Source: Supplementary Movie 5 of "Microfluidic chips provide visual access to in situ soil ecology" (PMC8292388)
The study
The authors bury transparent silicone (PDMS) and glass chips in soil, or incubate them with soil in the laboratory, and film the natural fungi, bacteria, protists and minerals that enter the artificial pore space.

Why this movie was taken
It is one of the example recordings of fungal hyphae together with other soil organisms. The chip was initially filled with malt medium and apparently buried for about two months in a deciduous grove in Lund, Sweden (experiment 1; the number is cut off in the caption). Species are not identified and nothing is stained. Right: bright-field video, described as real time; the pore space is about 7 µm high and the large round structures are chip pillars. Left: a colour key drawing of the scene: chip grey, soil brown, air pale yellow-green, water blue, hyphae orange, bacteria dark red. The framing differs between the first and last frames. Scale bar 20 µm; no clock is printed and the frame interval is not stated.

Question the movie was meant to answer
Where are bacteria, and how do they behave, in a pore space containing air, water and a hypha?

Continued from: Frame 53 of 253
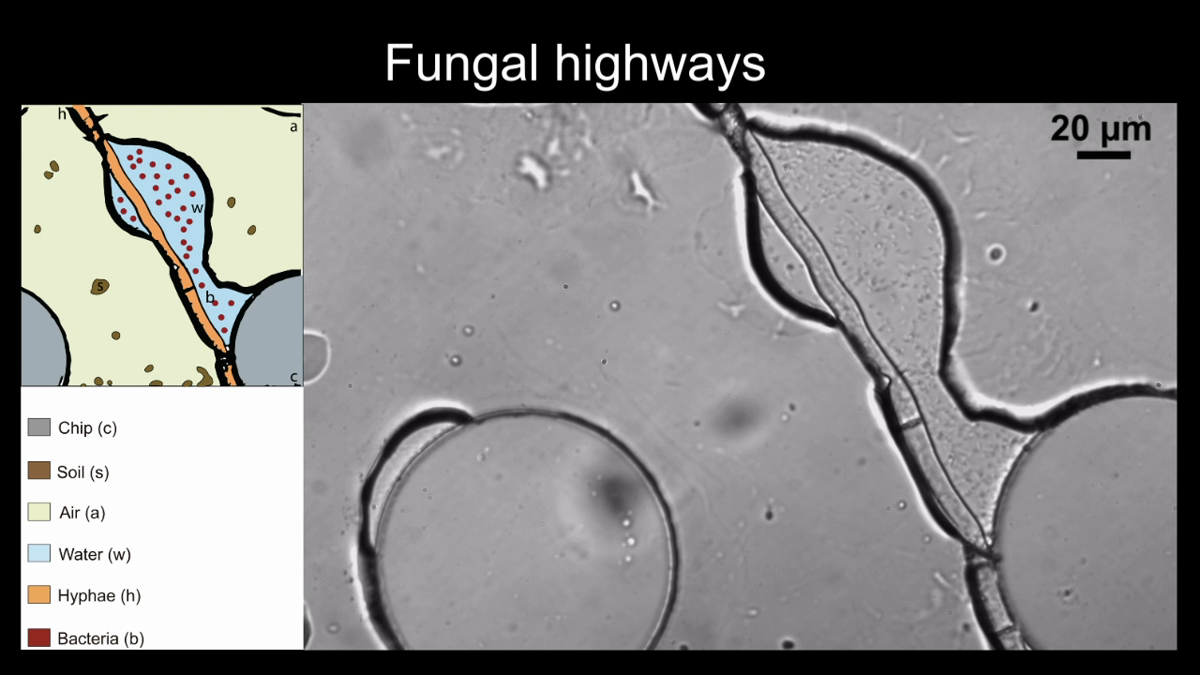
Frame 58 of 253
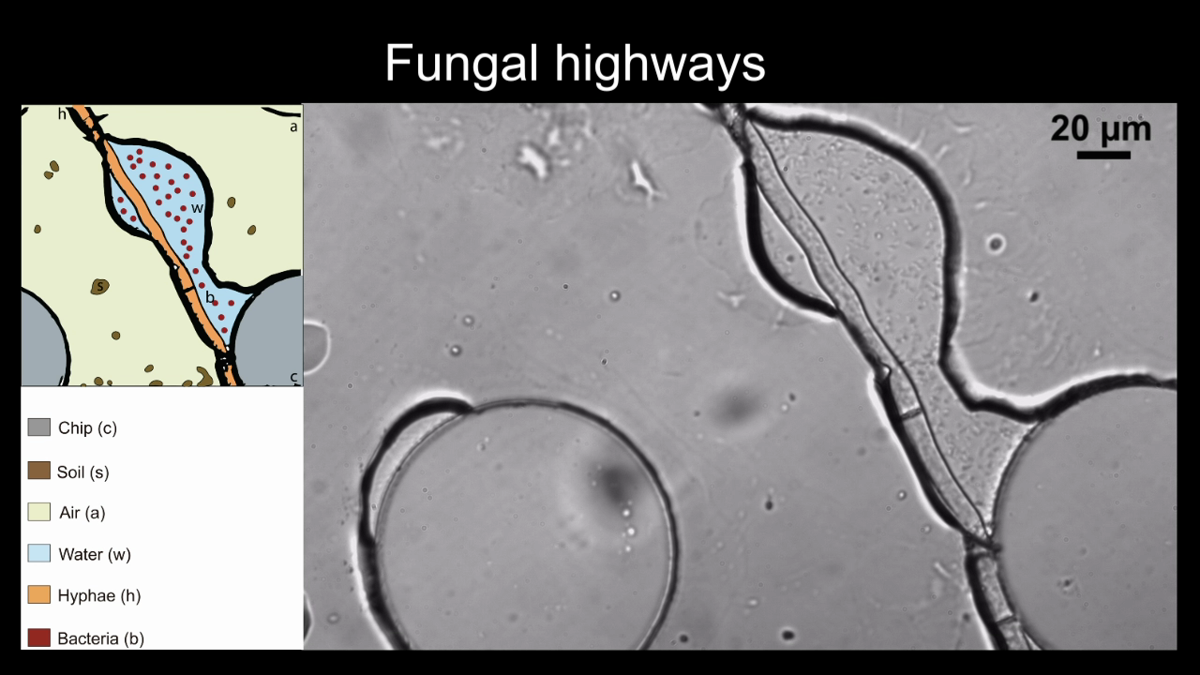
The bacteria keep rearranging throughout the large pocket while the hypha and menisci hold their form, moving only with the whole scene.

The row along the air edge now looks less like trapped cells. At the last note the specks lined the meniscus, but they then lie slightly inside it and finally form a looser scatter reaching into the pocket. Cells pinned by surface tension should keep their places, so most here are probably free cells passing close to the edge, although a few could still be held.

The waist behaves differently: a faint, speckled line spans it from the hypha to the corner of the meniscus and keeps its place relative to the septum. I may therefore have mistaken a fixed feature for crowded bacteria. It could be residue left by an earlier water edge, a mark on the chip or a few attached cells. Rods lie on both sides of it, so it shows no sign of excluding them from the wedge.

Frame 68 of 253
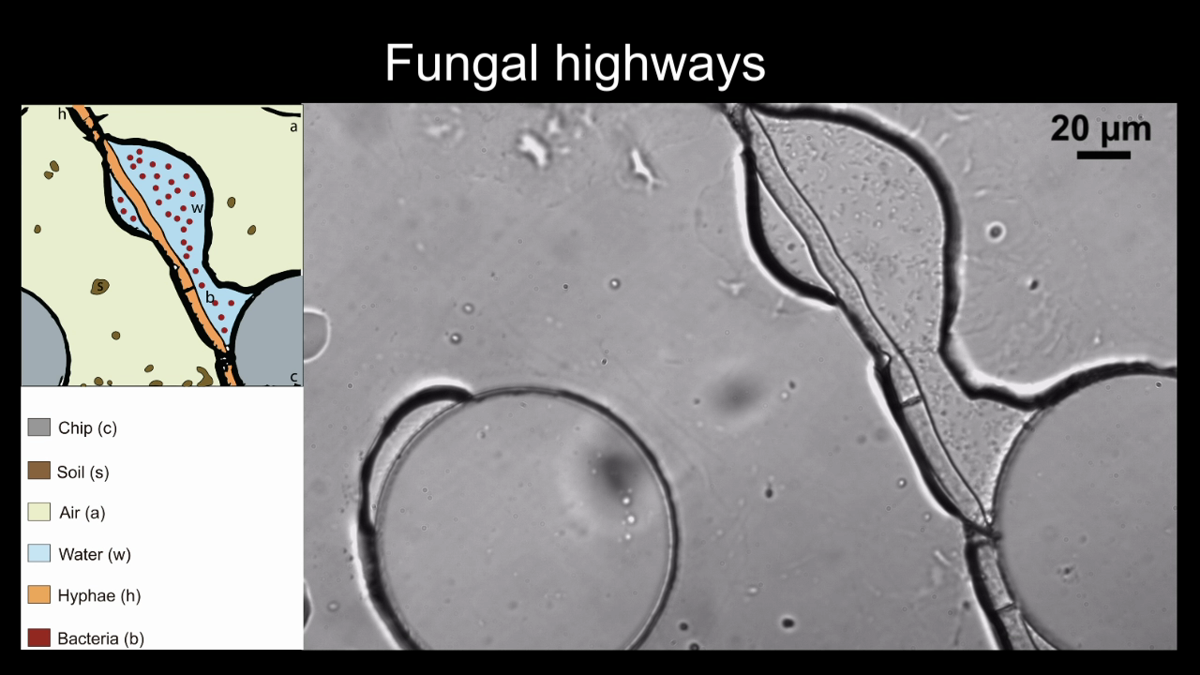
The bacteria keep exchanging places in a stable, hypha-held pocket. The rods again form new patterns against the septum and dry-side particles, with no front moving toward either neck. A looser, darker crowd does recur in the middle of the large pocket, level with the lower end of the smaller one, although its individual rods change. It could be a region where cells linger, but rods above it look paler, so different swimming depths or a slightly tilted focal plane would also explain it.

The speckled line across the waist keeps its place relative to the septum throughout, strengthening the case for residue or attached cells rather than a passing crowd. Specks again line the air edge just above the waist, so my last note dismissed that row too readily: cells may repeatedly visit the edge, or a few may be held there.

The view has now slid far enough to show a second water wedge beyond the lower pinch, between the hypha and the same pillar. Its specks change from image to image, so bacteria probably live there too. The hypha thus links two inhabited pieces of water, though no rod is visibly passing between them.

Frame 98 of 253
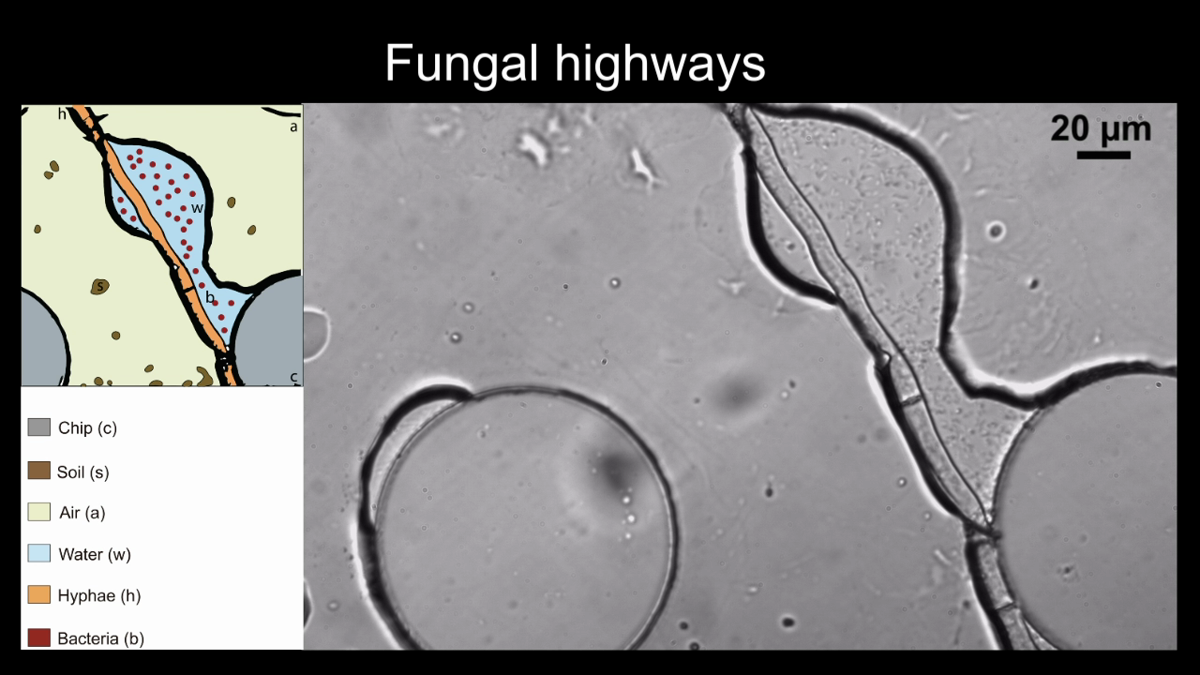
The bacteria remain in a steady state of mixing: individual rods change places, but the population neither shifts toward one end nor thins out over this longer interval. Rods still occupy the large pocket from hypha to meniscus and the wedge by the pillar, in a new pattern in every new image, while the menisci, septum and dry-side particles hold their relative places. The water is therefore neither draining nor visibly carrying cells in one direction.

The darker area in mid-pocket keeps its place beside the hypha as a soft smudge, while sharper rods change around and over it. My earlier reading of a crowd where cells linger now looks doubtful: it may be an out-of-focus mark on the chip, like the blurred spots elsewhere, or cells at another depth. The speckled waist line also persists, which fits attached or inert material.

The view barely moves here, and it shows specks flickering just as fast beyond the lower pinch, both within the hyphal strand and in the second wedge by the pillar. The pinch itself stays still and dark. Inhabited water thus lies on both sides of it, but no rod is visibly passing, so the movie still shows hypha-linked habitats rather than travel between them.

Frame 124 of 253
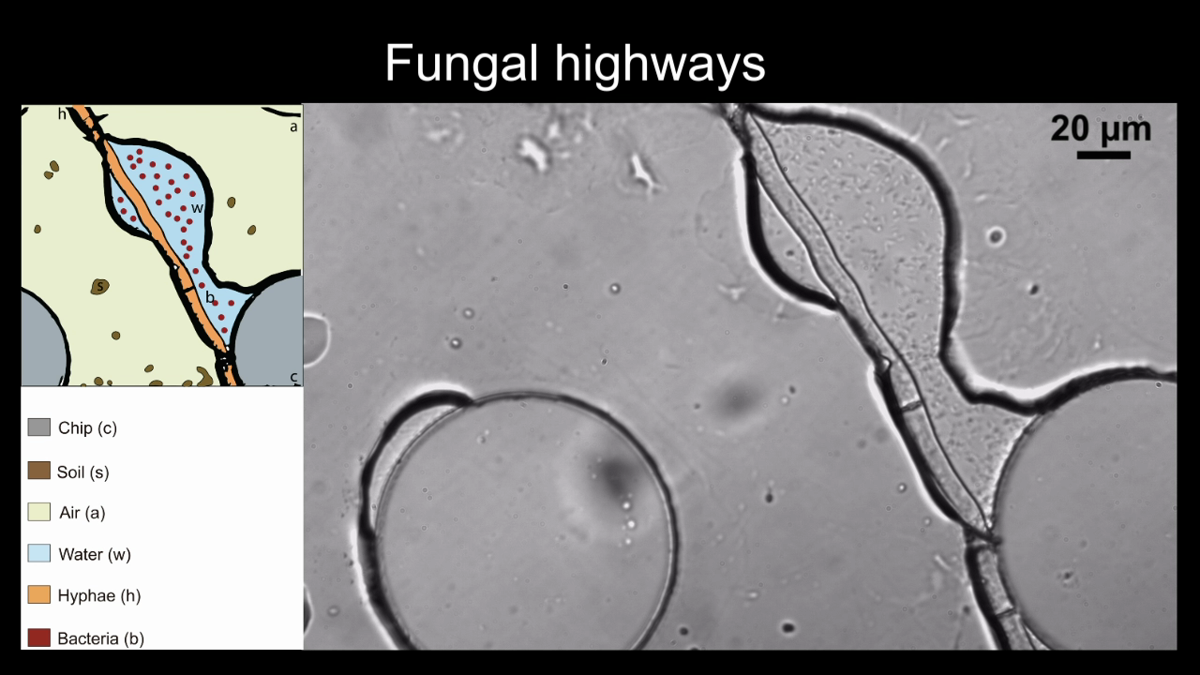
The bacteria keep mixing at steady state, with no sign of migration, settling or loss. Rods still reach from the upper neck to the wedge by the pillar. Their pattern changes between views while the septum, hyphal walls and menisci keep their shape, so the wet habitat persists with neither growth nor drainage visible.

The rods also point in many directions, with no shared alignment or stream. That argues against collective swarming or bulk flow and fits cells moving independently. Their speed argues for swimming: each new image keeps only about a third of the previous pattern, whereas Brownian motion over about a tenth of a second should leave most of it. The larger speck in the smaller pocket, which is free but passive, moves by less than a micrometre over the whole interval.

The mid-pocket smudge and the waist line return at the same places beside the hypha but vary in clarity, which favours fixed material seen through a changing layer of cells or focus. Specks also remain along the air edge above the waist, so a few cells could be held there. Specks keep changing beyond the lower pinch, but no rod visibly crosses either neck.

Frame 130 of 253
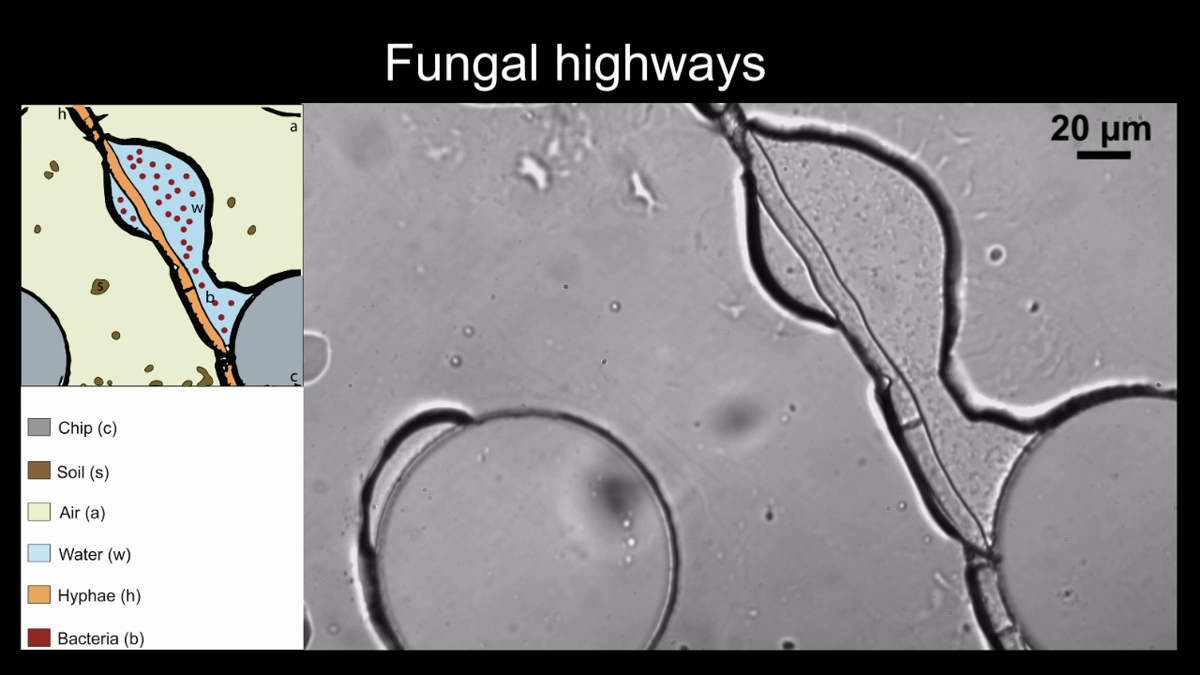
The bacteria keep mixing in an unchanged pocket, and the moving view helps rule out one passive cause. The chip slides about 7 µm across the field, bringing the upper neck back into view, yet the menisci keep their curves and the rods show no common drift or sloshing. At this scale, surface tension and viscosity probably make water and chip move as one body, so the new rod patterns come from movement of the cells themselves, most likely swimming, plus changes in focus. The larger speck in the smaller pocket is carried along with the chip and shifts by only a fraction of a micrometre within the water, as a passive particle should.

The speckled waist line keeps its place beside the hypha. Above the upper neck the hypha is again a narrow, dark-edged strand with no resolvable bacteria, and none is seen crossing.

Nothing here shows that the fungus actively keeps this habitat wet: no growth or directed streaming inside the hypha is evident, and a dead hypha with a wettable wall could hold the water equally well.

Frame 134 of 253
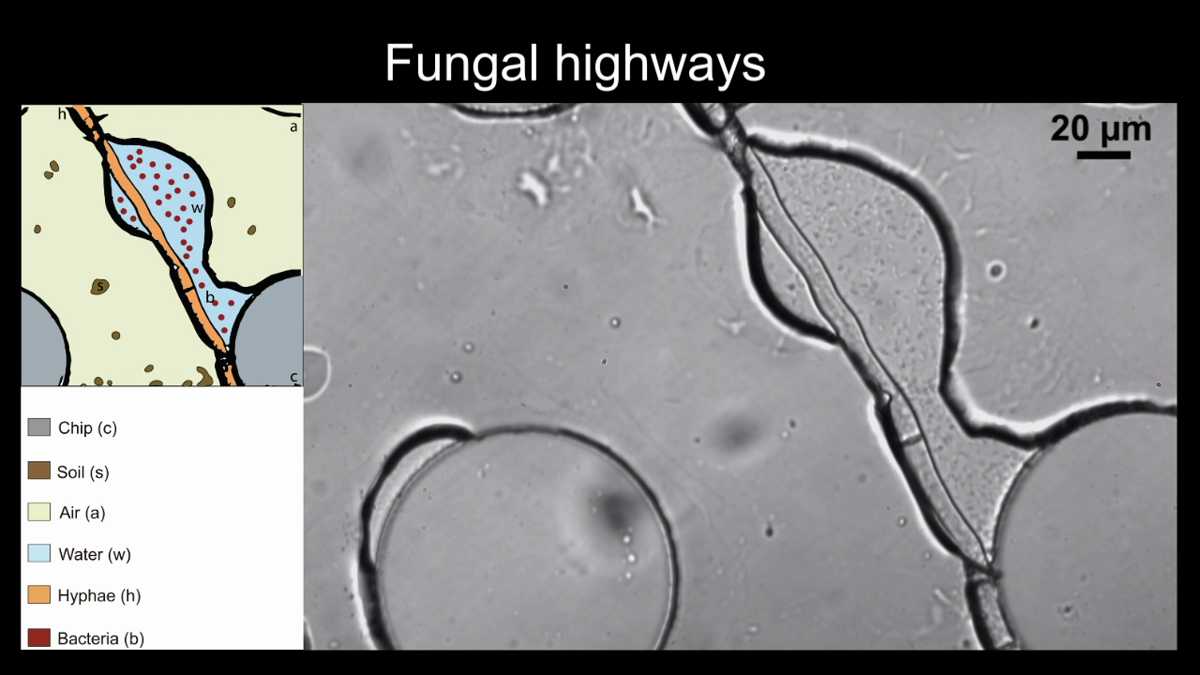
The bacteria keep reshuffling inside the same hypha-held water, with no net change in where they live. Relative to the septum and dry-side particles, the rods in the upper and middle pocket form a new pattern, still pointing in many directions and reaching the air edge. They look crisper than before, which probably reflects focus rather than arrivals. The speckled waist line keeps its place, again fitting attached or inert material, while the larger speck in the smaller pocket drifts by about half a micrometre.

The hypha's own shape may help hold the water boundary. A small knob on its dry side, above the septum, sits where the thick dark edge begins in both views; such a bump could pin a contact line. It lies too far from the septum to be an obvious clamp connection, so it does not identify the fungus.

Fine specks also lie within the hyphal outline. They could be organelles, bacteria in water squeezed above or below the hypha, or bacteria inside a dead compartment, so they are not evidence of transport. No rod visibly crosses either neck.

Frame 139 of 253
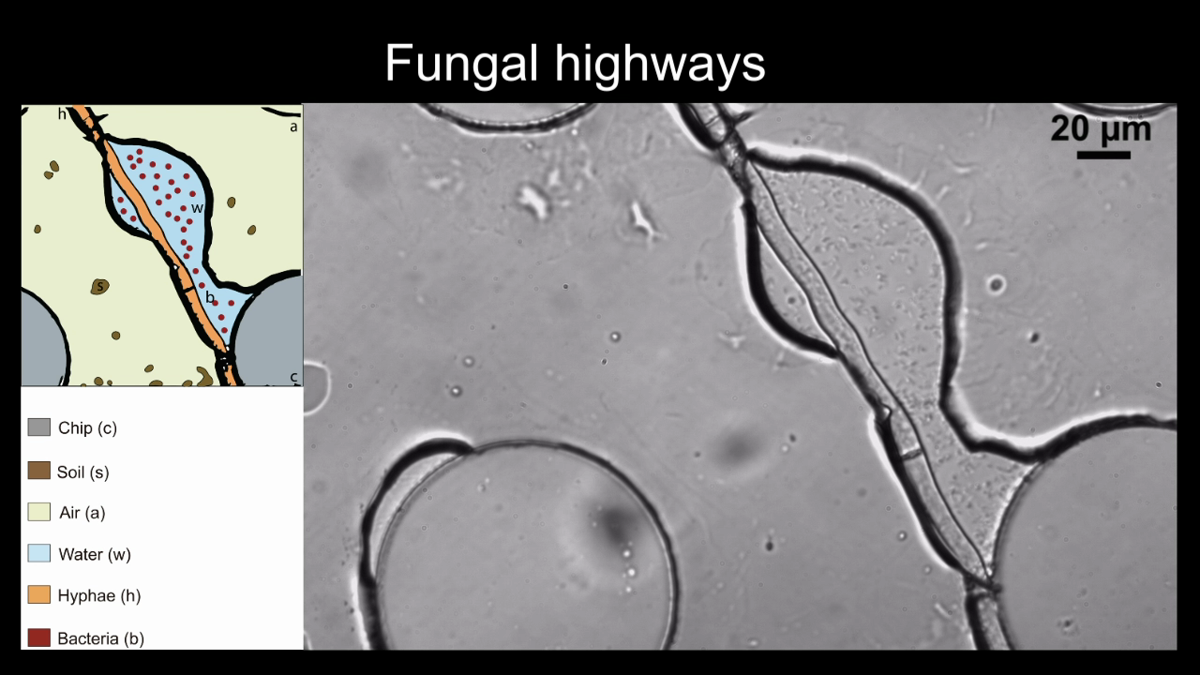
The bacteria keep mixing in the same hypha-held water, with no net movement toward either end. Against the septum and the dry-side particles, the rods in the upper and middle pocket again form a new pattern. Many are crisp enough to show their length, still pointing in varied directions, so they behave as separate cells rather than a film or stream. The waist line and the row of specks at the air edge just above it persist, which again fits attached residue or a few held cells.

The view now includes more of the hypha above the upper neck, where a small pointed projection juts from its side. It could be a short side branch, debris or a corner of trapped liquid. If it is wettable, such roughness could hold a little water beyond the neck, but I see no bacteria there and none crossing, so continuous wet passage along the hypha remains unproven.

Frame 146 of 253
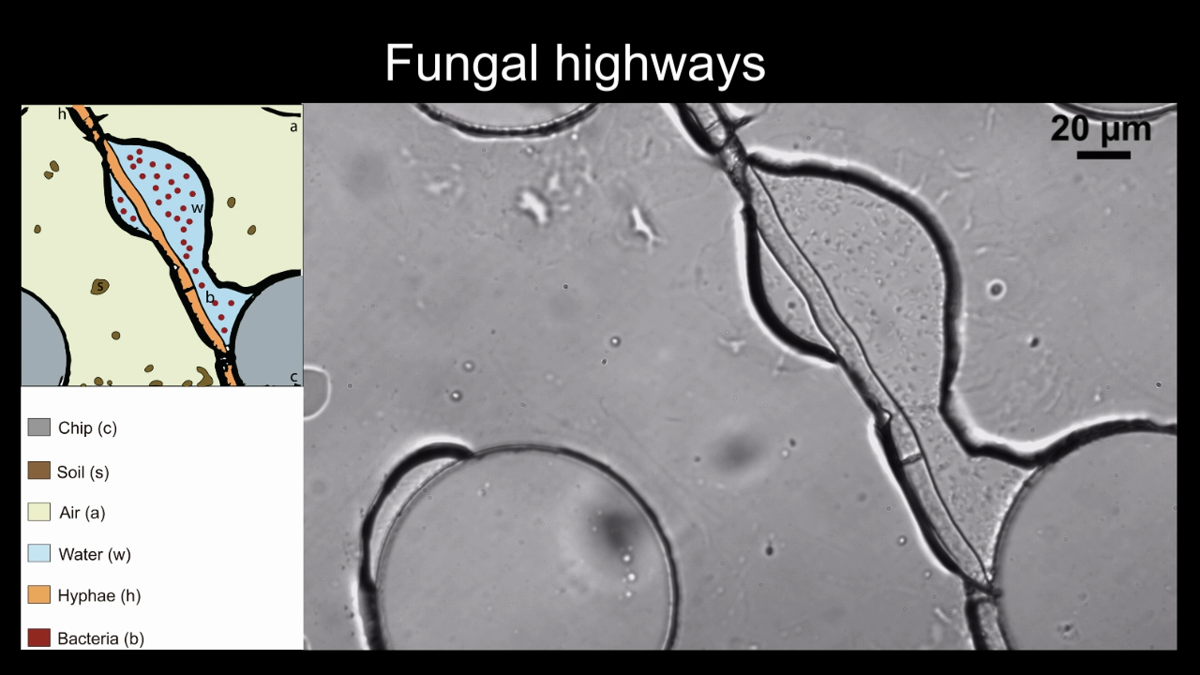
The bacteria keep mixing in an unchanged pocket: the rods in the upper and middle part form new patterns, even within the last two frames, while the scene barely shifts. Hypha, septum and menisci hold their places, as does the speck in the smaller pocket, so cell movement rather than the moving view accounts for most of the turnover, with focus still contributing.

The speckled waist line ends where the meniscus bends sharply, with rods on both sides. Faint curved marks also lie on the dry side beyond that bend. Both could be deposits from earlier water edges, and the bend may be where residue pins the present one, though marks on the chip would look similar.

This matters for how the bacteria arrived. The chip began full of medium, so the pocket may be a remnant the hypha held back as air entered, with cells trapped inside rather than delivered along the hypha. No rod visibly crosses either neck, so the movie does not decide between these.

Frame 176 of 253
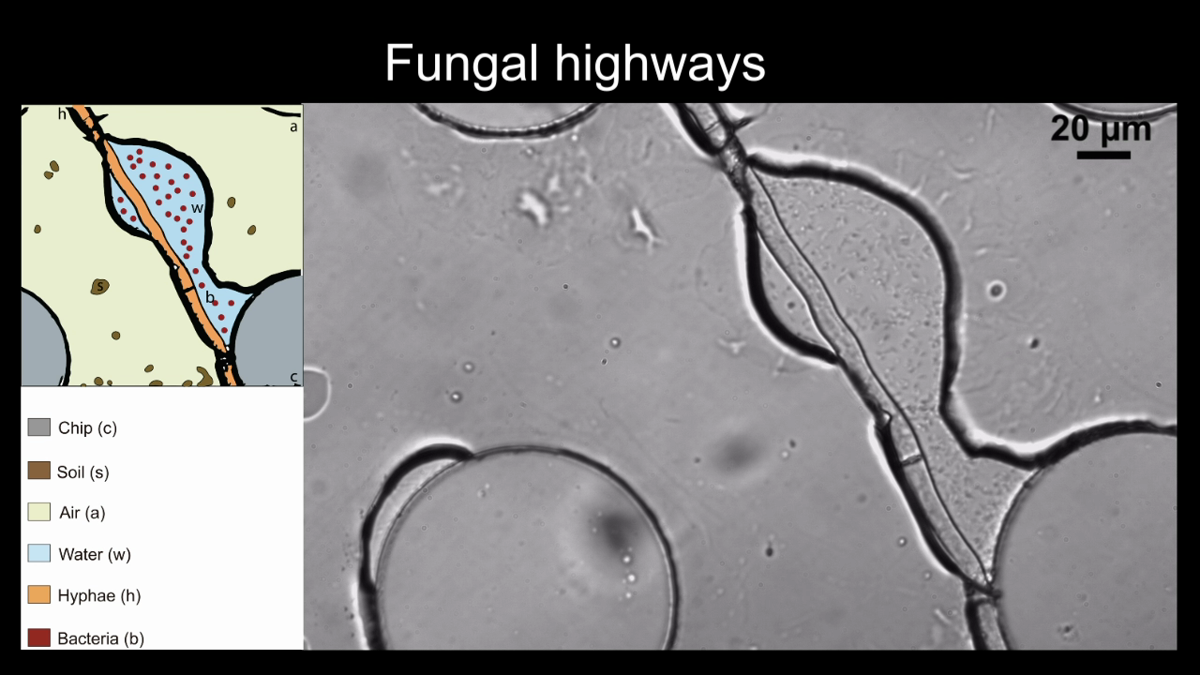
The bacteria keep mixing in the same pocket, and this interval strengthens the case that many of them swim. The chip ends almost exactly where it began, so hypha, septum, menisci and dry-side particles overlay directly, yet the rods in the large pocket do not: each new image keeps only about a third of the previous pattern. The recording renews its image every three or four frames, so that is roughly 0.1 s at ordinary playback. Brownian motion would carry a 1–2 µm rod only about 0.3–0.4 µm in that time and leave most of the pattern intact. A swimmer as fast as the soil bacterium Pseudomonas putida, about 32 µm/s in liquid (PMC9765564), would cover about 3.5 µm, close to the 4–5 µm between visible cells, which also explains why single tracks cannot be followed.

The smaller pocket supplies its own control. Its larger speck drifts by less than a micrometre over the whole interval, at the Brownian pace expected of a 2 µm particle, while the small rods around it change places in every image.

The waist line and some specks along the air edge just above it persist among the moving cells. No rod visibly enters either neck, so any swimming here serves local exploration, not demonstrated travel along the hypha.

